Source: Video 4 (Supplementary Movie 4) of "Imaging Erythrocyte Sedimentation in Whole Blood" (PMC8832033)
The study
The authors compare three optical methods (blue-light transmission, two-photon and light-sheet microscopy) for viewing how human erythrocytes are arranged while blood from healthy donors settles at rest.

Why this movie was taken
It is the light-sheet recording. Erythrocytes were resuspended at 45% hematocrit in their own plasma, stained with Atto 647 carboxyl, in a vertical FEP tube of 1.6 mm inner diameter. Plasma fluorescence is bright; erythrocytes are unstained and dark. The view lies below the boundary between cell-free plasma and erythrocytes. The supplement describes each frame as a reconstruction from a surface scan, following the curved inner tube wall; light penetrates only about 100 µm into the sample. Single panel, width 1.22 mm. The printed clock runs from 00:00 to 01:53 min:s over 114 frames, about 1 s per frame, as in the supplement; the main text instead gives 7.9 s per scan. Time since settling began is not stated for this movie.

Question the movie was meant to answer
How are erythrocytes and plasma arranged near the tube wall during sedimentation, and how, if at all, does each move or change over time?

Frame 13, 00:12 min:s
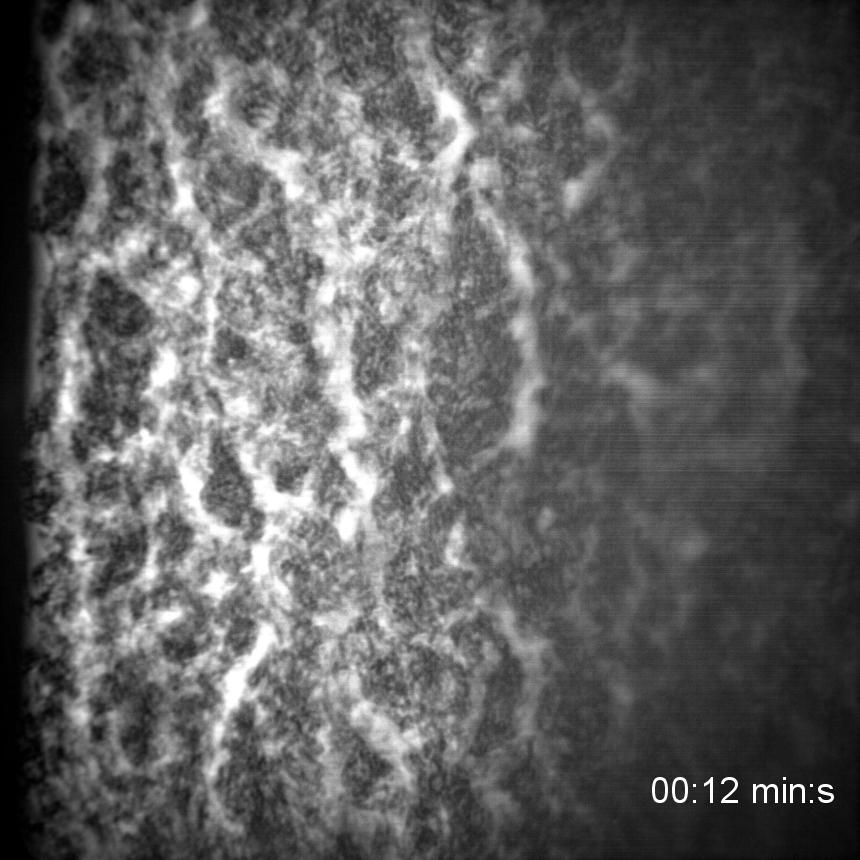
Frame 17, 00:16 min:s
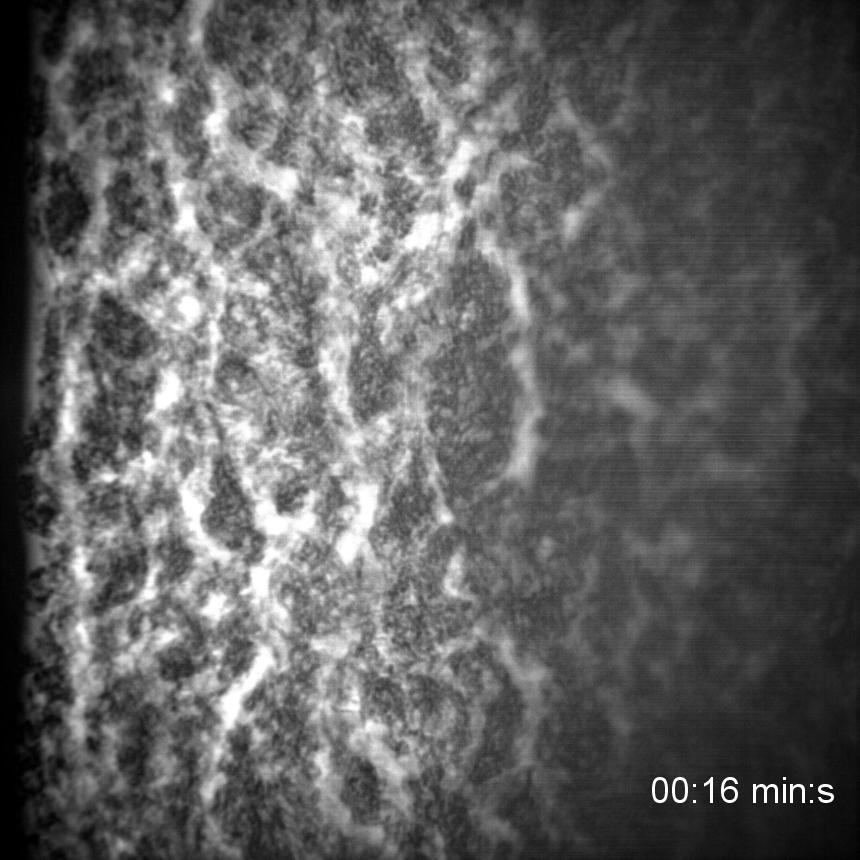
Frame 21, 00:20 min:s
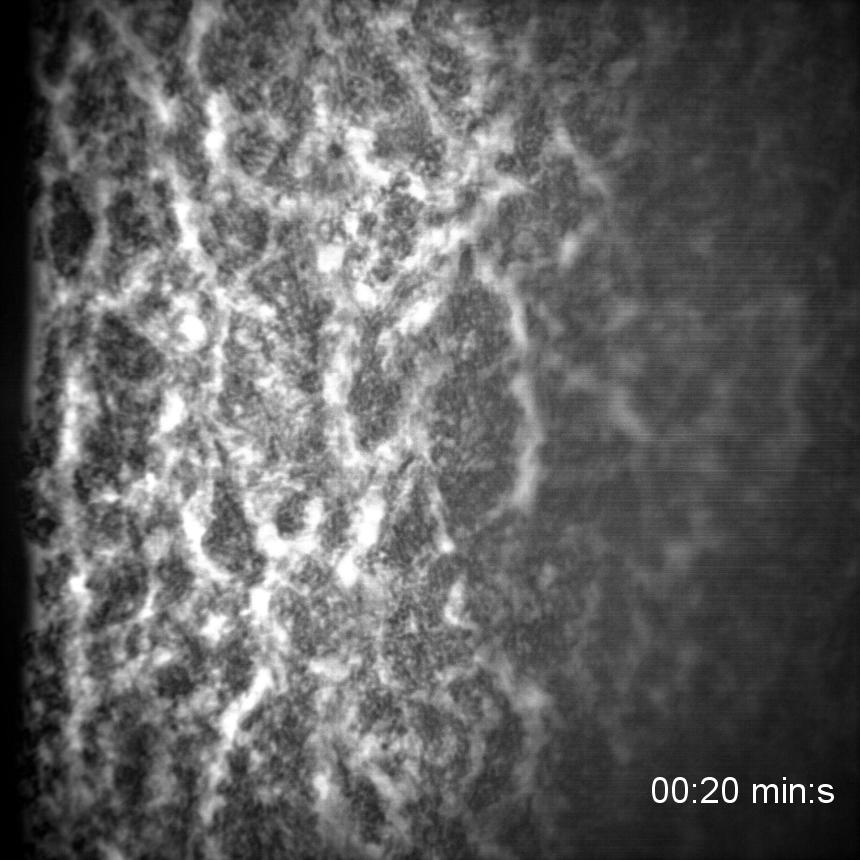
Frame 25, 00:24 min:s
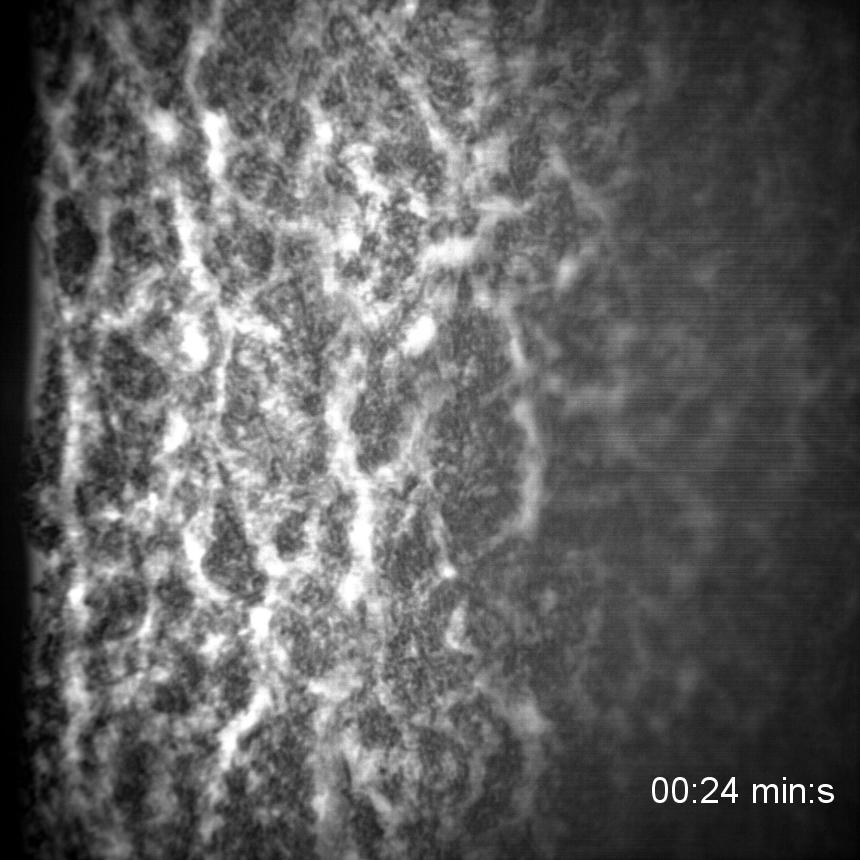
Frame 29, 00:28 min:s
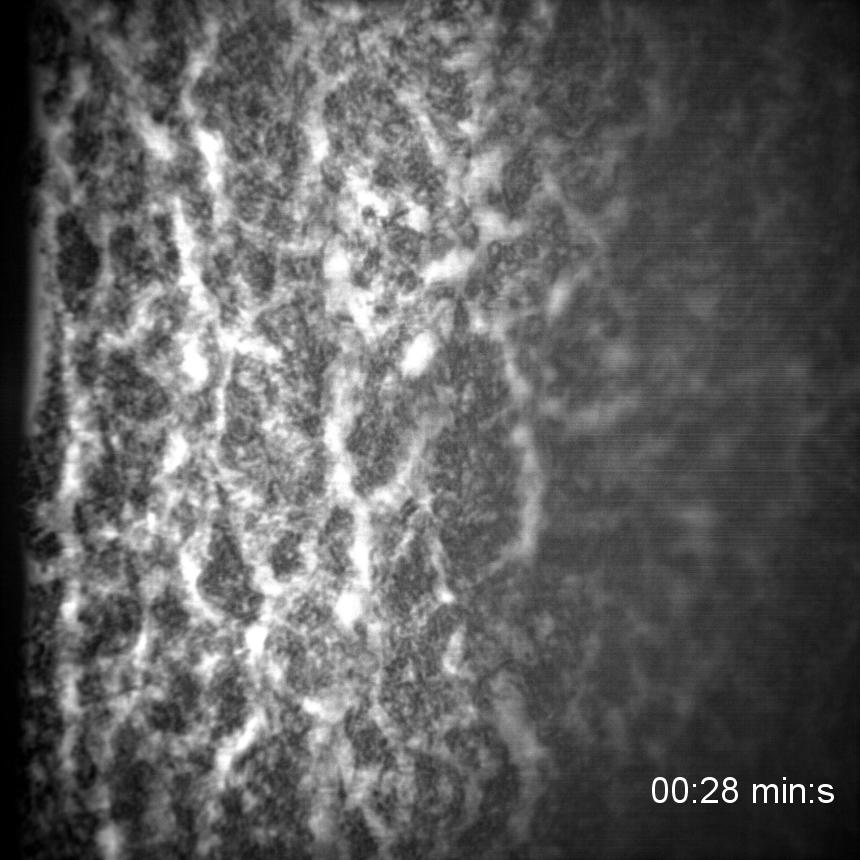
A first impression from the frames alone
Two plasma paths alternate: the band above the oval forms when the channel below is plugged and breaks up when it reopens. Seen: when the channel fills with grainy cells around 00:16, plasma gathers into an oblique band above the oval. The band thins and loses its patches by 00:20-00:24 as the channel reopens. When the channel is plugged again at 00:32, pockets above the oval link into a band once more, and this band breaks up by 00:36 as the channel widens. The notes treat these as separate local exchanges. Inference: displaced plasma may be shared between two connected routes, so closing one raises pressure and opens the other; or one rocking aggregate may mechanically squeeze both. Only two cycles are visible, so chance remains possible.

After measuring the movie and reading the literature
Plasma channel clogs twice as nearby band brightens
In one movie of settling human blood, a narrow plasma channel was blocked by cells and reopened twice, and a plasma band about 0.4 mm away was clearly larger during one blockage and only slightly larger during the other, which is too little to show that plasma switches between the two paths.

As blood settles, red cells form a sinking, compacting gel and displaced plasma must climb through cracks. The first reader proposed that two plasma paths near a large oval aggregate take turns.

The decisive tests come first. Flow and pressure in the two gaps cannot be measured from this movie, and the depth stack is not available. The tests that could be run mostly go against switching: the band starts growing before the channel closes, and is back near its earlier size while the channel is still shut; the second event is ordinary; later windows are within chance.

The channel half is real: 2 of 2 claimed closures are present. The bright column below and left of the oval is cut by grainy cells from frame 17, most closed at frame 20, open again at frame 24-25 (bottleneck 226, 161, 225). A briefer cut at frame 33 (184) is gone by frame 36 (230). In the kymograph the first plug stands for seven frames; the second looks like a dark packet displaced upward.

The band half holds clearly for 1 of 2 events. The oblique band swells to 56% bright area at frame 19, more than any of 94 comparison patches. At frames 32-33 it gains about 4 points, equalled by one patch in ten, and this gain can vanish when the box or threshold is changed. Counting every closed episode, 1 of 5 shows a clear swelling; in frames 1-5 the channel is closed and the band small. The series are anticorrelated (r -0.77 over frames 13-37; -0.79 over 7-56), which few patches equal (4 of 96; 0 of 78), but the pair was chosen after viewing and one event dominates. A bright pocket survives the supposed break-up, and a nearer pocket does not respond. No field-wide brightness change explains the signals; a local shift of sampled depth could, since frames average sharp zones of a scan.

The best reading, by inference, is ordinary gel-channel behaviour: one channel is blocked by loose cells and flushed, while gaps above the oval are remodelled as it sinks faster than the material above it. The source paper already reports dynamic channels whose upward plasma drags aggregates; its figures and supplements plot no channel series. Other movies could not test the claim. I found gel channelling in blood and clogging in artificial channels, but no alternating gaps in settling blood. Exchange between these two gaps is neither shown nor excluded.

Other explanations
1. Hydraulic sharing of displaced plasma, about 0.15. For: r -0.77 to -0.79 near zero lag; event 1 exceptional. In a loose search of other closures, the gap above was larger in 222 of 332 overlapping pairs, but by 4 points or more in only 48, and the pairs are not independent and include this region. Against: band leads at onset and recedes early, event 2 ordinary, no link in f38-60, f61-89 within chance, f1-5 opposite, nearer pocket does not respond. The gaps may join the same column, so parallel routes are not shown.
2. Shared squeezing by a rocking aggregate, about 0.1. For: local differential settling. Against: no rocking was measured; not separately tested.
3. Local change of sampled depth, about 0.1. For: each frame averages sharp zones of a 74-slice scan and is not a true section. Against: no field-wide change. Needs the volume stack.

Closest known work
Nearest: PMC8832033 (opened, source): same channels and dragged aggregates; lacks any closure series or paired gaps. What is left as new is one plugged-and-cleared channel followed frame by frame, and its uncertain association with one neighbouring band. PMC8067274 (opened passages): same gel model, cracks or channels after minutes that enhance upward plasma flow; no clogging or exchange in the passages read. It cites Pribush 2010 on channeling in sedimenting blood, which I could not open. PMC9803713 (opened passages): rigid particles clog artificial parallel microchannels at constant pressure; fixed channels and declining flow, no alternation in the passages read. PMC12369462 and PMC4980593 (search openings only): clogging in porous or microfluidic media, not blood.

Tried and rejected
Fixed areas in the oval's frame gave mixed signs because gaps above it drift out; replaced by separate tracking. The curved lobe/oval gap was rejected as the channel. The lower pocket as the band: raw r -0.08, +0.49 to +0.56 detrended. Band connectivity: only r -0.45, -0.35 detrended. First null run returned nothing, replaced by a check. Circular shift: r -0.53 detrended, no shift as negative, given little weight because of slow trends and one dominant event. Late windows lacked a null; run in a check and within chance. Box and threshold variation: the overall sign is stable in 36 of 36, event 2 positive in 34 of 36. Field-wide search of other closures: 222 of 332 overlapping pairs positive, 48 by 4 points or more; not independent, so not used as proof.

